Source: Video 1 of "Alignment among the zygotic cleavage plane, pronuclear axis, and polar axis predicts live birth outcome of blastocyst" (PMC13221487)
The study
The authors retrospectively review time-lapse footage of human embryos from conventional IVF or ICSI, transferred singly as fresh or frozen blastocysts. They annotate three features of the zygote (cleavage plane, pronuclear axis and polar axis, the last based on the second polar body) and test whether their alignment relates to live birth.

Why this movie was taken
It illustrates how the axes are defined. One human egg is filmed in an Embryoscope+ incubator in transmitted light, with no fluorescent marker or label. Single panel, marked "Well 1". The printed clock runs from 0.3 to 31.8 h, about 0.2 h per frame on average (the paper states imaging every 10 min); its zero point is not stated. Whether this egg was fertilised by IVF or ICSI, and its clinical outcome, are not stated. No scale bar.

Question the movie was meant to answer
Where do the polar bodies and pronuclei lie over time, and how are they oriented relative to any cleavage plane?

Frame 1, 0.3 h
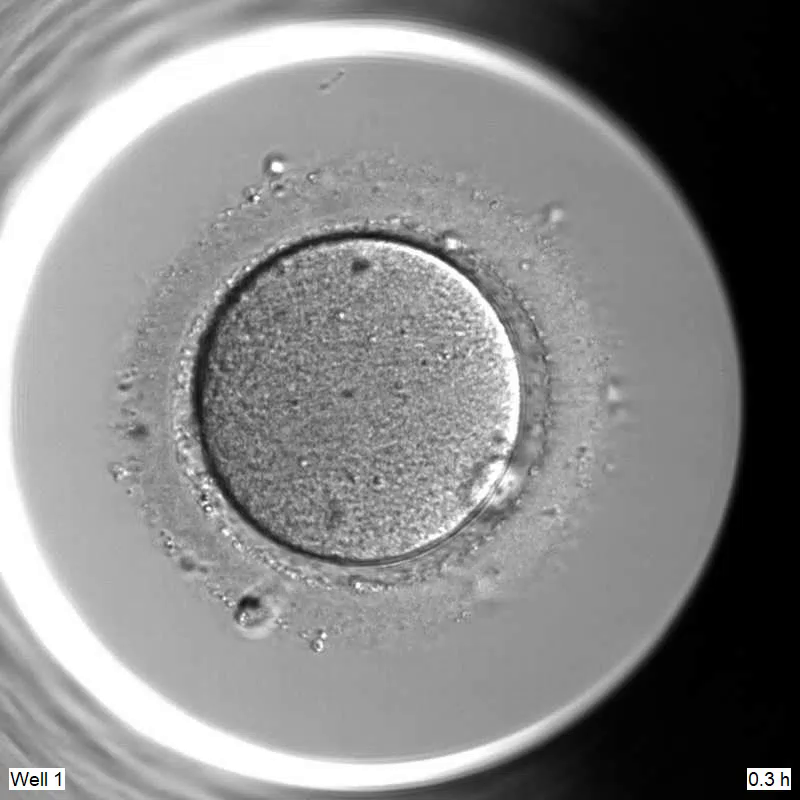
The cell is a human egg inside its zona pellucida, the glycoprotein coat, with specks and small blebs, probably leftover corona or cumulus material, clinging to the outside. A mature egg waits in metaphase II, its spindle anchored beneath the cortex, usually near the first polar body. Sperm entry, or sperm injection in ICSI, sets off calcium oscillations that release this arrest. The egg then expels half of its remaining chromatids in a second polar body, and maternal and paternal pronuclei form, move together and break down before the first cleavage. The second polar body marks where maternal meiosis ended, so the study can compare that polar axis with the pronuclear axis and the cleavage plane.

At 0.3 h the egg is a single round cell with evenly granular cytoplasm and no visible pronucleus or furrow. It nearly fills its coat, leaving little perivitelline space. A bright, irregular patch at one edge may be a polar body, probably the first, pressed against the cortex, but one focal plane cannot settle this. The state fits an egg before pronuclear formation. It does not show whether a sperm has entered or meiosis has resumed, and the clock's zero is unknown.

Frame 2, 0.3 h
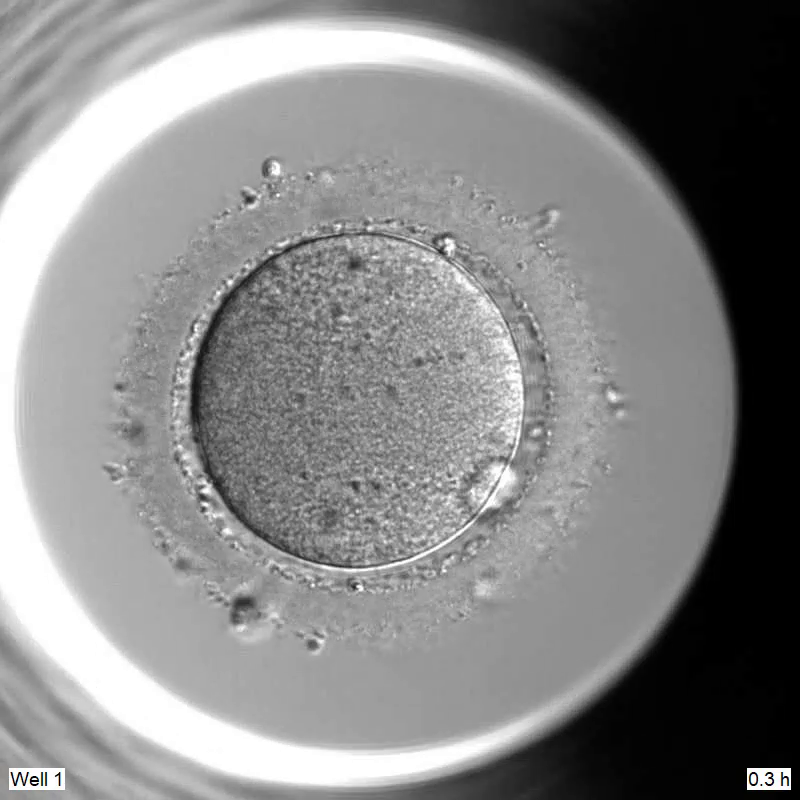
The egg shows no visible biological step here. The printed clock still reads 0.3 h, and the crisper cell outline fits a shift in focus rather than a change in the membrane. The cytoplasm stays evenly granular, with no pronucleus, furrow or newly extruded body.

The bright patch keeps its place at the cortex through the focus shift, so it is probably a real structure. It straddles the egg's edge, as a polar body would if it lay partly above or below the rim and flattened against it. If it is the first polar body, the meiotic spindle is probably nearby, although the two can drift apart and the spindle cannot be seen here.

The granular ring just outside the egg may be a narrow perivitelline space containing debris, with the broader band beyond it being the zona. Fertilisation and meiotic resumption remain undetermined.

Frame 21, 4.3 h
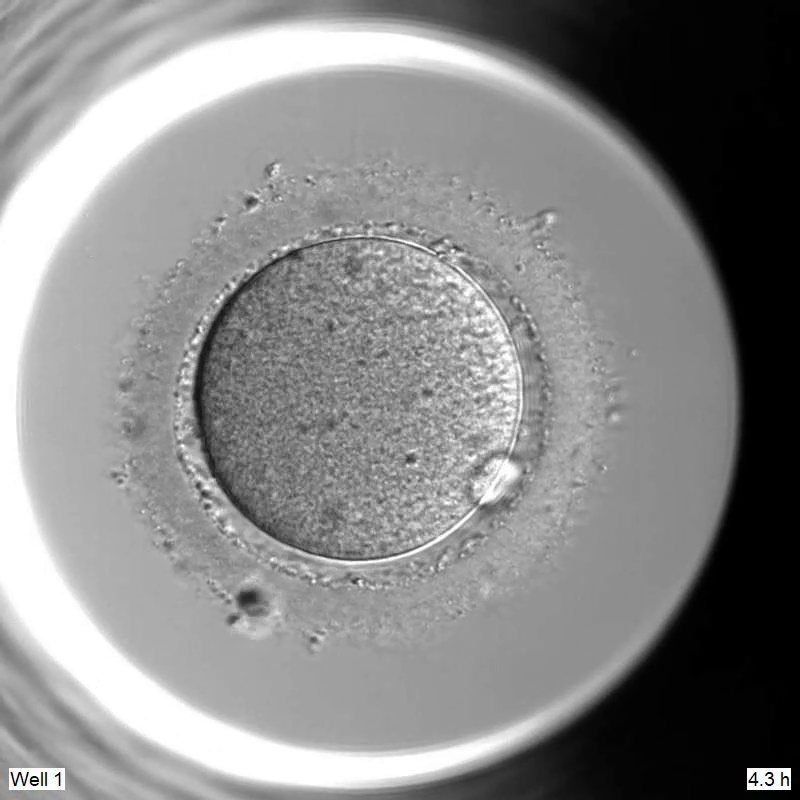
The egg is still one cell with no visible pronucleus or furrow at 4.3 h, but its interior is active. Small dark inclusions change position from one time to the next, so the cytoplasm is probably being stirred by actin or microtubules, although organelles passing in and out of focus would look similar. This movement alone does not show that the egg has been activated.

The egg becomes roughly 2% narrower, mostly within the first hour, and the perivitelline space widens a little. Slight contraction or water loss could cause this, as could a focus change.

The presumed polar body stays at the same cortical site and gains a rounder, sharper outline. In other human zygotes the second polar body usually emerges within a few hours of sperm entry, often near the first. It could be adding to this patch, but no separate second body is resolved, so completion of meiosis remains unproven.

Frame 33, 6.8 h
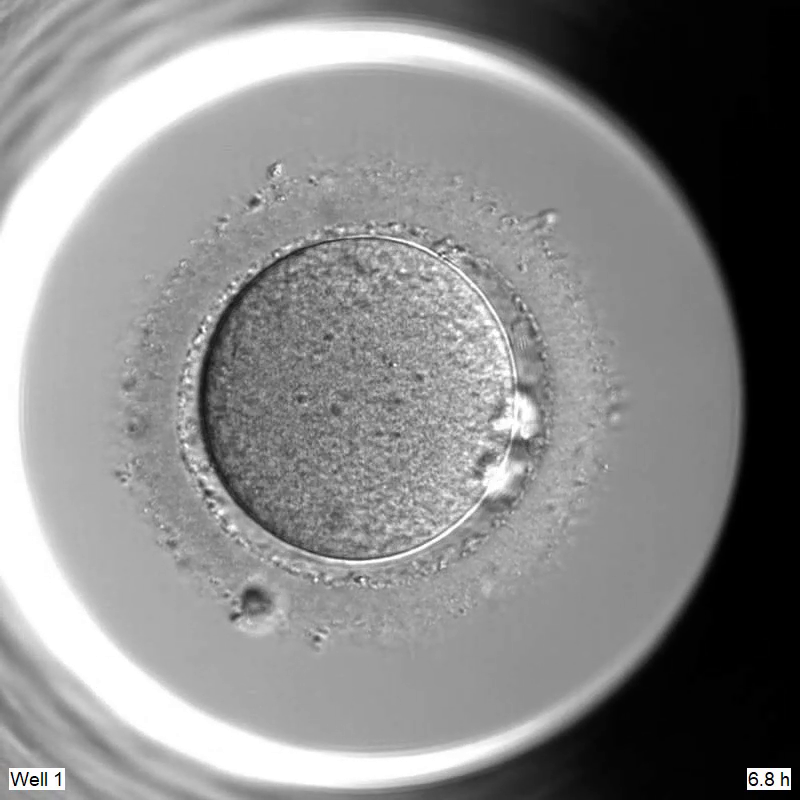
The egg has most likely completed meiosis II and expelled its second polar body. Between 4.7 and 5.2 h a new bright body appears at the cortex, about 25° around the egg's edge from the existing one. It then stays in place, gaining a rounder outline by about 5.9 h. This corrects my suggestion that the second body might be adding to the original patch: that patch is probably the first polar body alone.

The abrupt onset fits anaphase II, when a cortical spindle separates sister chromatids and an actomyosin ring pinches off one set with very little cytoplasm. A fragment of the first polar body moving into view is less likely, since the older body keeps its size.

Extrusion implies the egg is activated, probably by a sperm, though parthenogenetic activation can look the same. The egg also narrows by a few percent toward the polar bodies while its height holds, perhaps through cortical contraction. No pronucleus is visible yet.

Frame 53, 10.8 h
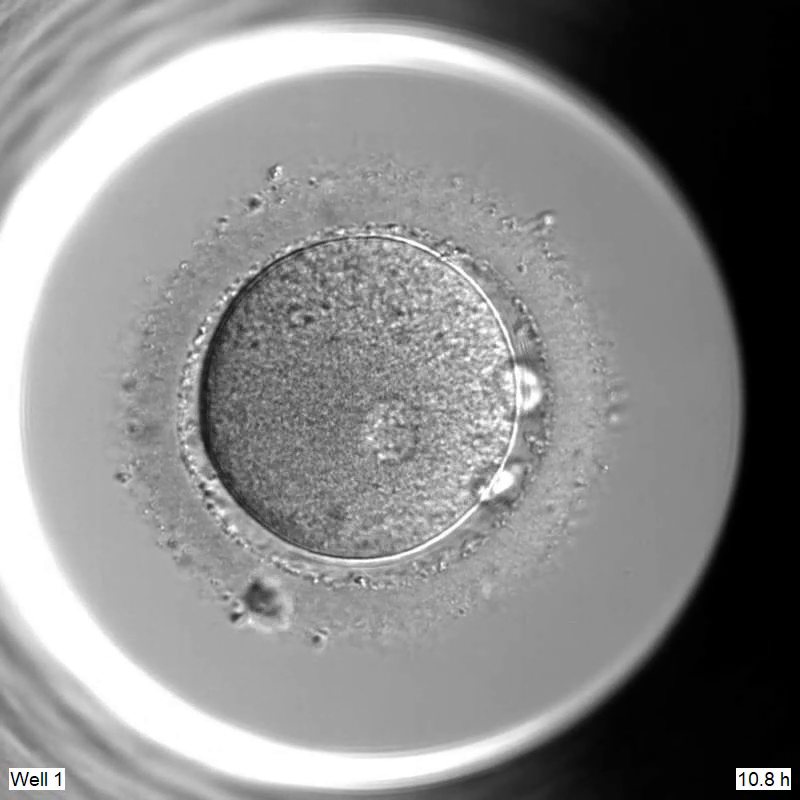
The zygote is now building at least one pronucleus. A faint patch of altered texture appears by 8.7 h, about a third of the way from the cell's centre toward the polar bodies. By 9.4 h it has a ring of granules, and by 10.8 h a rounder outline, roughly a sixth of the egg's width, with almost no drift. This fits a nuclear envelope forming around decondensing chromatin and swelling by import, about four hours after the second body appeared. The granules may be clustered organelles or nucleolar precursor bodies. A single outline could be either parental pronucleus, or two overlapping, so there is no pronuclear axis yet.

From 6.8 to 8.7 h, dark inclusions shift away from the polar bodies, and later coarse granules lie peripherally around finer central cytoplasm. Cytoskeletal transport, perhaps from a sperm aster, could do this.

One polar body rounds up and slides about 10° along the cortex, away from its neighbour, so its position only approximates the meiotic exit site.

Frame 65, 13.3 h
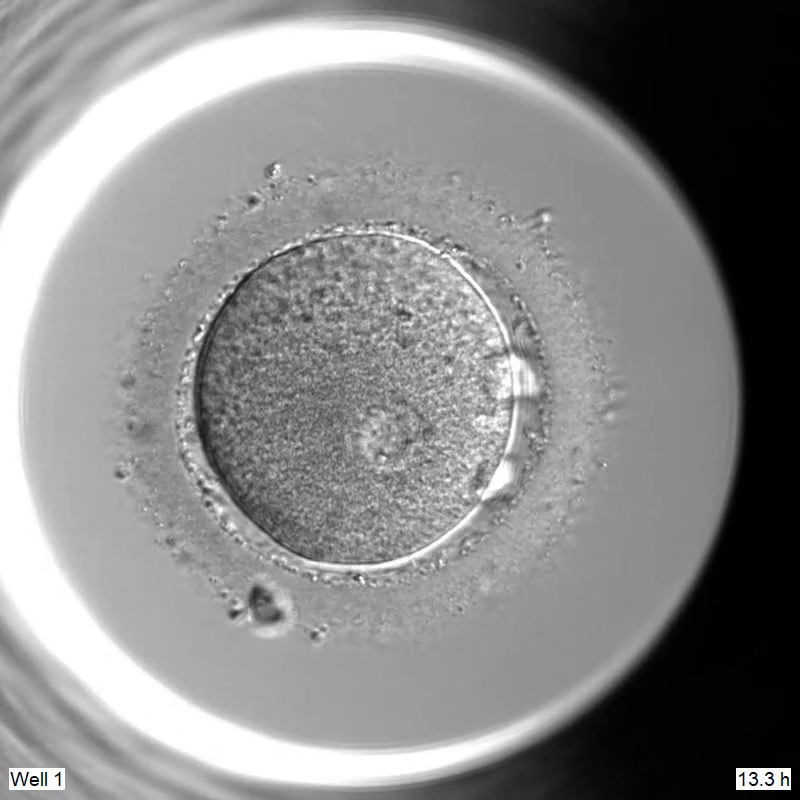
The pronucleus is maturing more than migrating. Between 10.8 and 11.5 h its boundary becomes a clear, nearly complete outline, consistent with a nuclear envelope expanding by membrane addition and protein import. It then changes little in size, at about a fifth of the egg's width, and stays in place. Discrete spots inside the outline favour nucleolar precursor bodies over the organelles I offered as an alternative. Their pattern changes, with some near one edge by 12.7 h, but movement, coalescence and focus cannot be separated.

No second, separate pronucleus is visible. The outline is less distinct at 13.3 h, so two nuclei overlapping along the optical axis remain possible. Fertilisation and a pronuclear axis are still unproven.

The zygote also enlarges by about 4% in projected area, perhaps by water uptake or changing cortical tension. One flank away from the polar bodies stays where it was while the cortex on either side moves outward, so from about 12 h the cell looks flattened there. The perivitelline space beside it stays open, which argues against the zona pressing on it; that cortex may be locally stiffer or tethered. Both polar bodies nearly hold position, while bright, jagged texture appears inside the egg's edge beside one. This could be local cortical remodelling or the polar body overlapping the cell.

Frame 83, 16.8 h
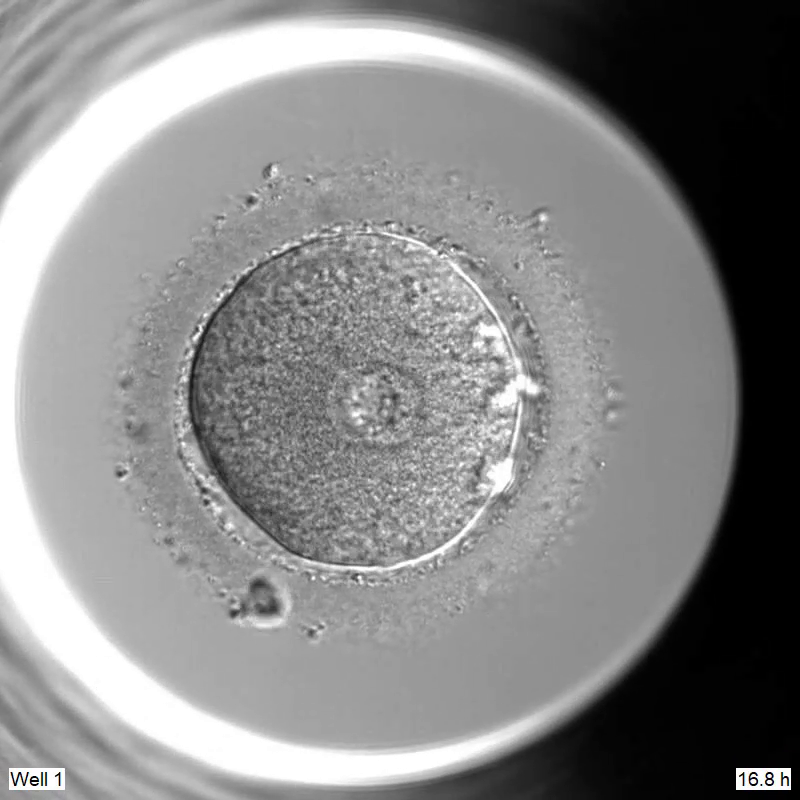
The zygote is drawing its pronuclear material toward the cell's centre, and that material now resolves into two overlapping outlines, so two pronuclei are probably present. The spotted region held still earlier, but moves about a tenth of the egg's width, mostly between 13.8 and 15.6 h, roughly halving its distance from the centre before slowing. In mouse zygotes, microtubules and dynein slowly carry both pronuclei inward, after a faster actin-driven step near the surface (PMC7864974); a similar pull probably acts here. Deceleration near the centre fits forces coming into balance.

A wider, fainter ring surrounds the spots from about 14 h. By 15.9–16.4 h it separates into two crossing arcs, as two nuclei stacked in depth would give, with the brightest spots, probably nucleolar precursor bodies, in the zone where they overlap. A single nucleus inside an organelle-cleared halo fits less well. The centres are still too close in projection to give a dependable pronuclear axis.

The egg also regains about 3% in width, reversing its earlier narrowing. The later-formed polar body changes around 15 h: a rounded, dark-edged form spreads over the egg's rim, away from its neighbour, then irregular patches replace it. In other human zygotes, second polar bodies often move like amoebae, shrink or fragment (PMC11989818), and crawling or fragmenting would fit here. The other polar body stays put. No furrow has formed.

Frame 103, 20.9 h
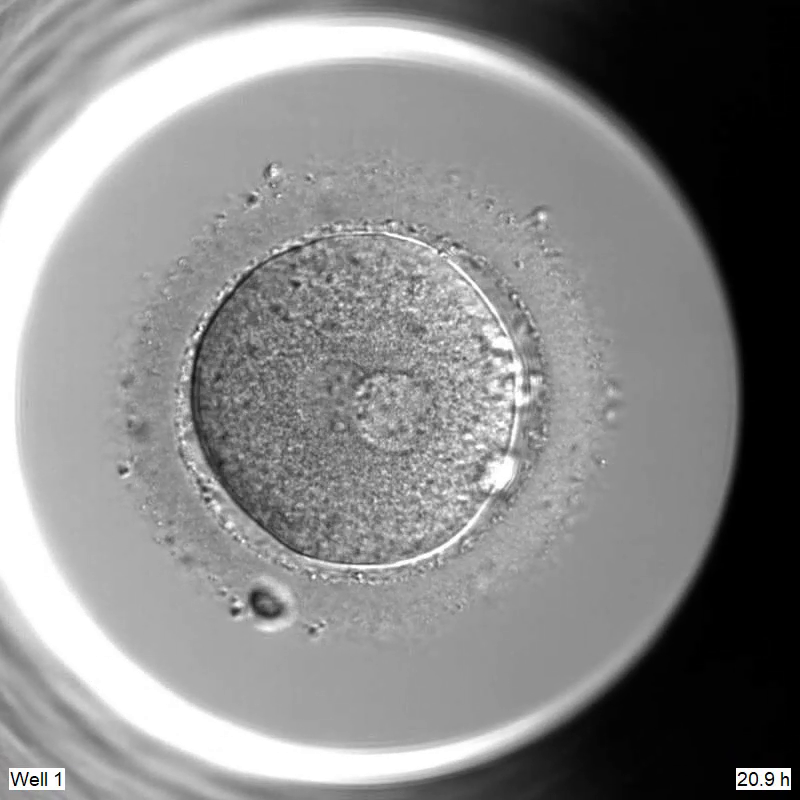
The zygote's two pronuclei slide apart in projection until they lie side by side, so sperm and egg have most likely each contributed a genome. The partner's outline projects beyond the first nucleus, on the side away from the polar bodies, from about 17.3 h. It is still partly overlapped at 19.0–19.5 h and largely abuts the other by 20.9 h. Their centres separate from less than a tenth to about a fifth of the egg's width, which supports the overlap in depth I read at 16.8 h. The pair probably rotates or rolls toward the focal plane, although focus could help reveal it.

Their axis, seen in projection, now points roughly between the two polar bodies. Parental identity is unmarked.

Spots, probably nucleolar precursor bodies, gather near the shared boundary. In bovine zygotes, centrosomes may help cluster the parental chromosomes at this interface before mitosis (PMC8563290); something similar could act here.

The later-formed polar body balloons outward near 19.0 h, flattens, then extends a thin stalk with a knob across the perivitelline space at about 20.0–20.3 h. That restless shape fits amoeboid movement, blebbing or early fragmentation. The compact polar body barely moves. Both pronuclei remain visible, and no furrow has formed.

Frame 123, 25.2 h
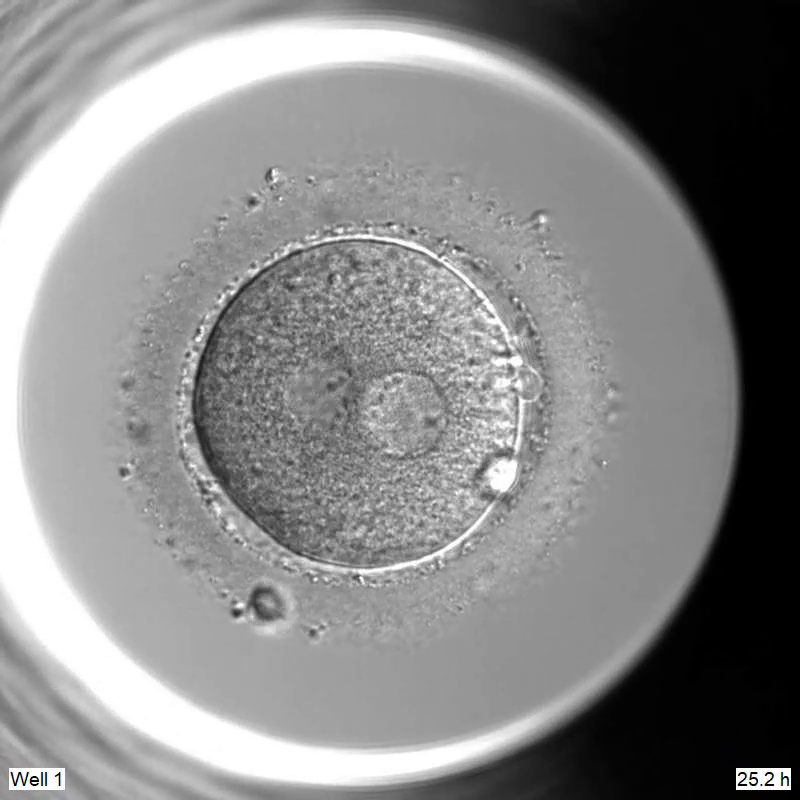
The zygote is in late pronuclear stage, modestly enlarging and reorienting its nuclei rather than entering mitosis. The pronucleus nearer the polar bodies grows from about 24% to 26% of the egg's width, probably by continued nuclear import and membrane addition. Its partner becomes clearer but stays smaller and softly outlined, so it probably lies at a different depth. Their centres move from about a fifth to a quarter of the egg's width apart, which fits expansion plus slight rotation.

The projected axis does not hold still. It swings by about 8° toward the compact polar body by 22.8–24.6 h, then returns within about half an hour to point roughly between the two bodies, as it did at 20.9 h. The nuclear pair is probably rocking under cytoskeletal forces, so a single snapshot gives its angle only approximately.

Dark spots in the fainter pronucleus sit near its partner. In the sharper one, they are scattered by 21.5 h and fewer by 25.2 h, leaving finer, partly streaked texture, so the clustering I noted is not stable there. Nucleolar precursor bodies may be fusing or shifting, or chromatin may be reorganising, but focus could contribute.

The later-formed polar body pushes out a clear, rounded bleb by 24.6 h, supporting blebbing or early degeneration. Both pronuclei persist, and no cleavage plane exists yet.

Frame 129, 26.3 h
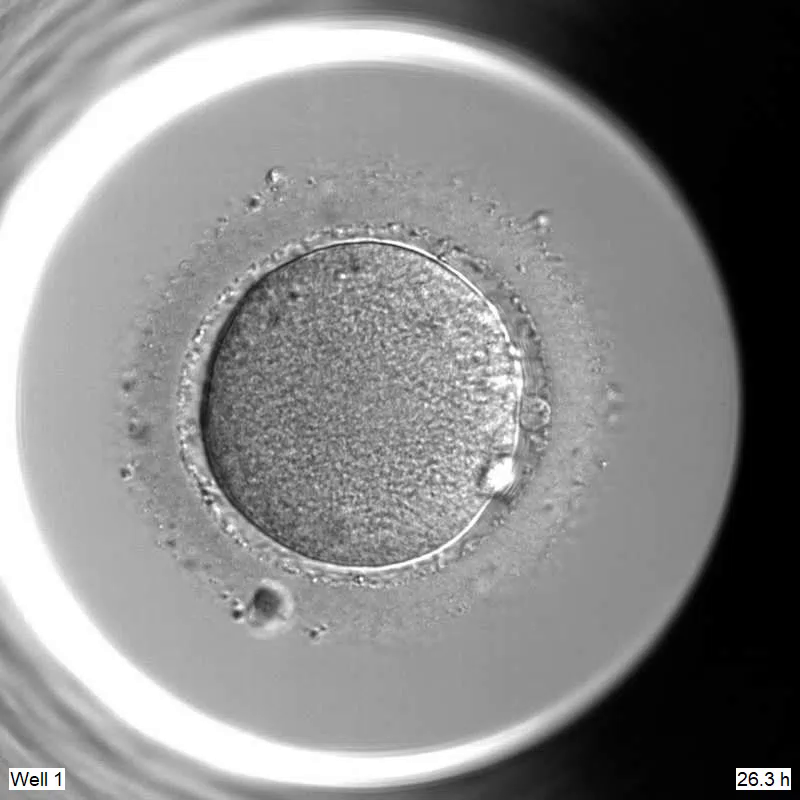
The zygote enters its first mitosis. Both pronuclei remain visible at 26.0 h, then lose their outlines and spots almost together by 26.2 h, leaving at most a faint smooth trace that is gone by 26.3 h. The egg's edge stays sharp, so focus loss is unlikely. Rising CDK1–cyclin B activity probably dismantles both envelopes and condenses their chromatin; a shared cytoplasm explains the near-synchrony. Their last projected axis still pointed roughly between the polar bodies.

Granules now spread evenly through the former nuclear region. In mouse and bovine zygotes, each parental genome first builds its own spindle and the two then align (PMC8563290); imaged human spindles range from slender to dual-looking (PMC11199590). Neither spindle nor chromosomes can be seen here.

The egg also narrows by about 3%, mainly by drawing in its side opposite the polar bodies around the time the envelopes disappear, which fits mitotic cortical tightening. The blebbing polar body's vesicle now looks like a separate sphere in the perivitelline space, perhaps shed. No furrow exists yet.

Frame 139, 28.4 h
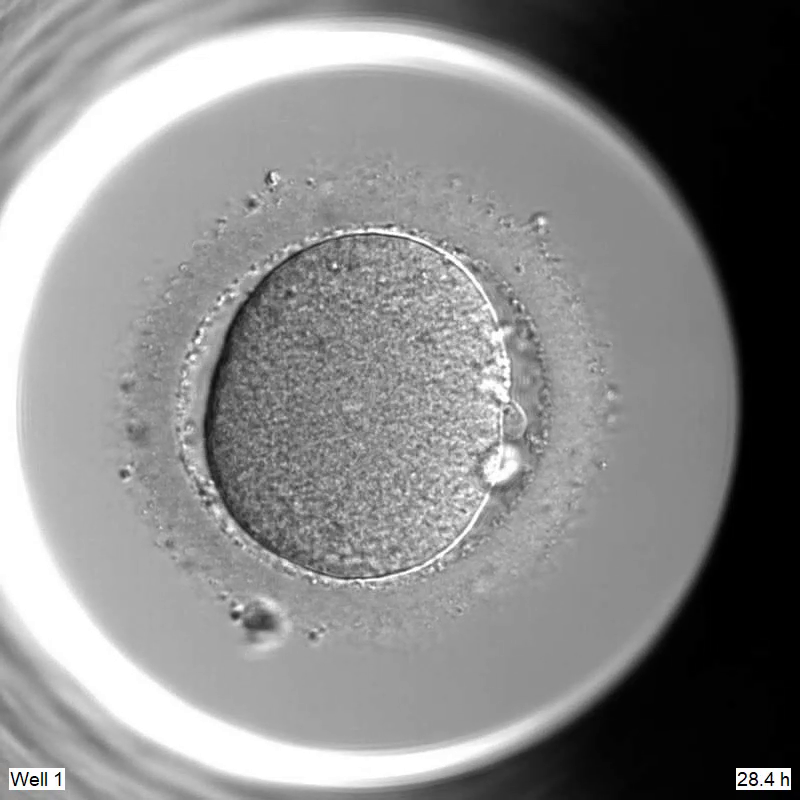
The zygote is probably passing from metaphase into anaphase, about two hours after its nuclear envelopes broke down. Until 27.9 h it only narrows slowly, by about 2%, and no nucleus reappears, consistent with a prolonged period of chromosome alignment on a spindle I cannot see. Then, between 28.2 and 28.4 h, the cell lengthens by about 5% and narrows by 3–4%, which fits spindle elongation and cortical forces preparing for cytokinesis.

The long axis lies roughly across the direction to the polar bodies. If the spindle follows it, the furrow should pass near the polar bodies and roughly contain the last pronuclear axis. Other work does not settle whether that is the rule: in mouse zygotes the first furrow has been reported to run both along and across the line joining the pronuclei (PMC6814755). No furrow confirms it yet.

The surface draws inward on the polar-body side, widening the perivitelline space. The blebbing polar body's vesicle follows and now sits against the cell, so my suggestion that it was shed looks doubtful; it probably remains attached.

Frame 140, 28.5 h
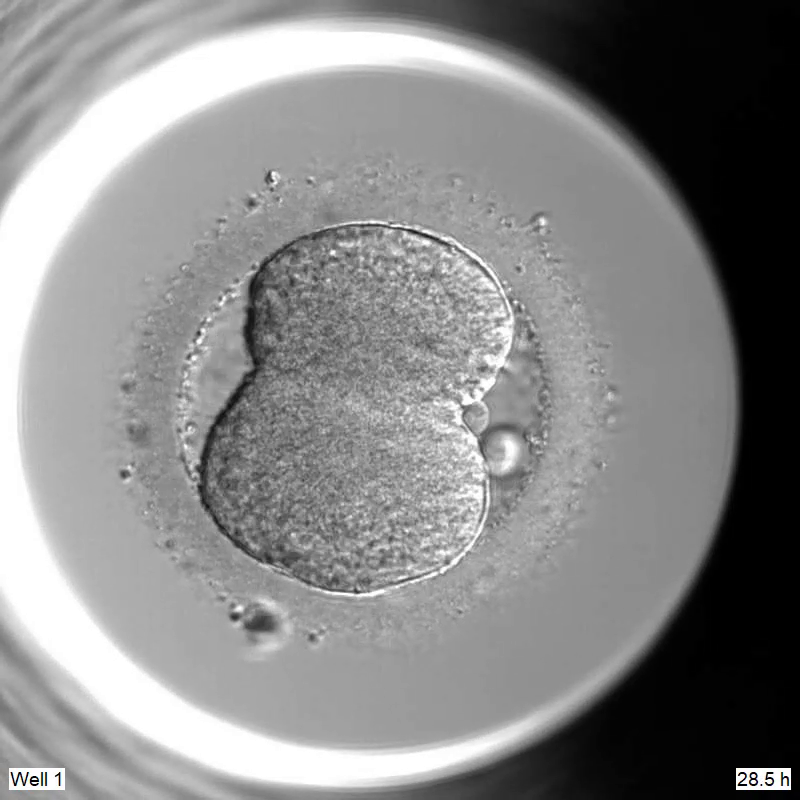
The zygote has begun cytokinesis, about two hours after envelope breakdown, supporting my reading that 28.4 h was near anaphase. Within about 10 minutes its waist narrows by roughly 30%, with similar ingression on opposite sides, while the cell lengthens another 7%. In animal cells, signals from the anaphase spindle activate RhoA at the equator, where actomyosin contracts into a ring; that probably drives this furrow. The two halves remain broadly joined, and the one with the compact polar body looks larger, although projection and unfinished cleavage limit that comparison.

The furrow enters near both polar bodies, between the compact one and the irregular remains of the other. Its plane roughly contains the last projected pronuclear axis, matching the predicted geometry. The clear vesicle travels inward with the furrow, so it is probably attached to the surface. The compact polar body now stands as a rounded sphere beside the retreating cortex, in a wider perivitelline space.

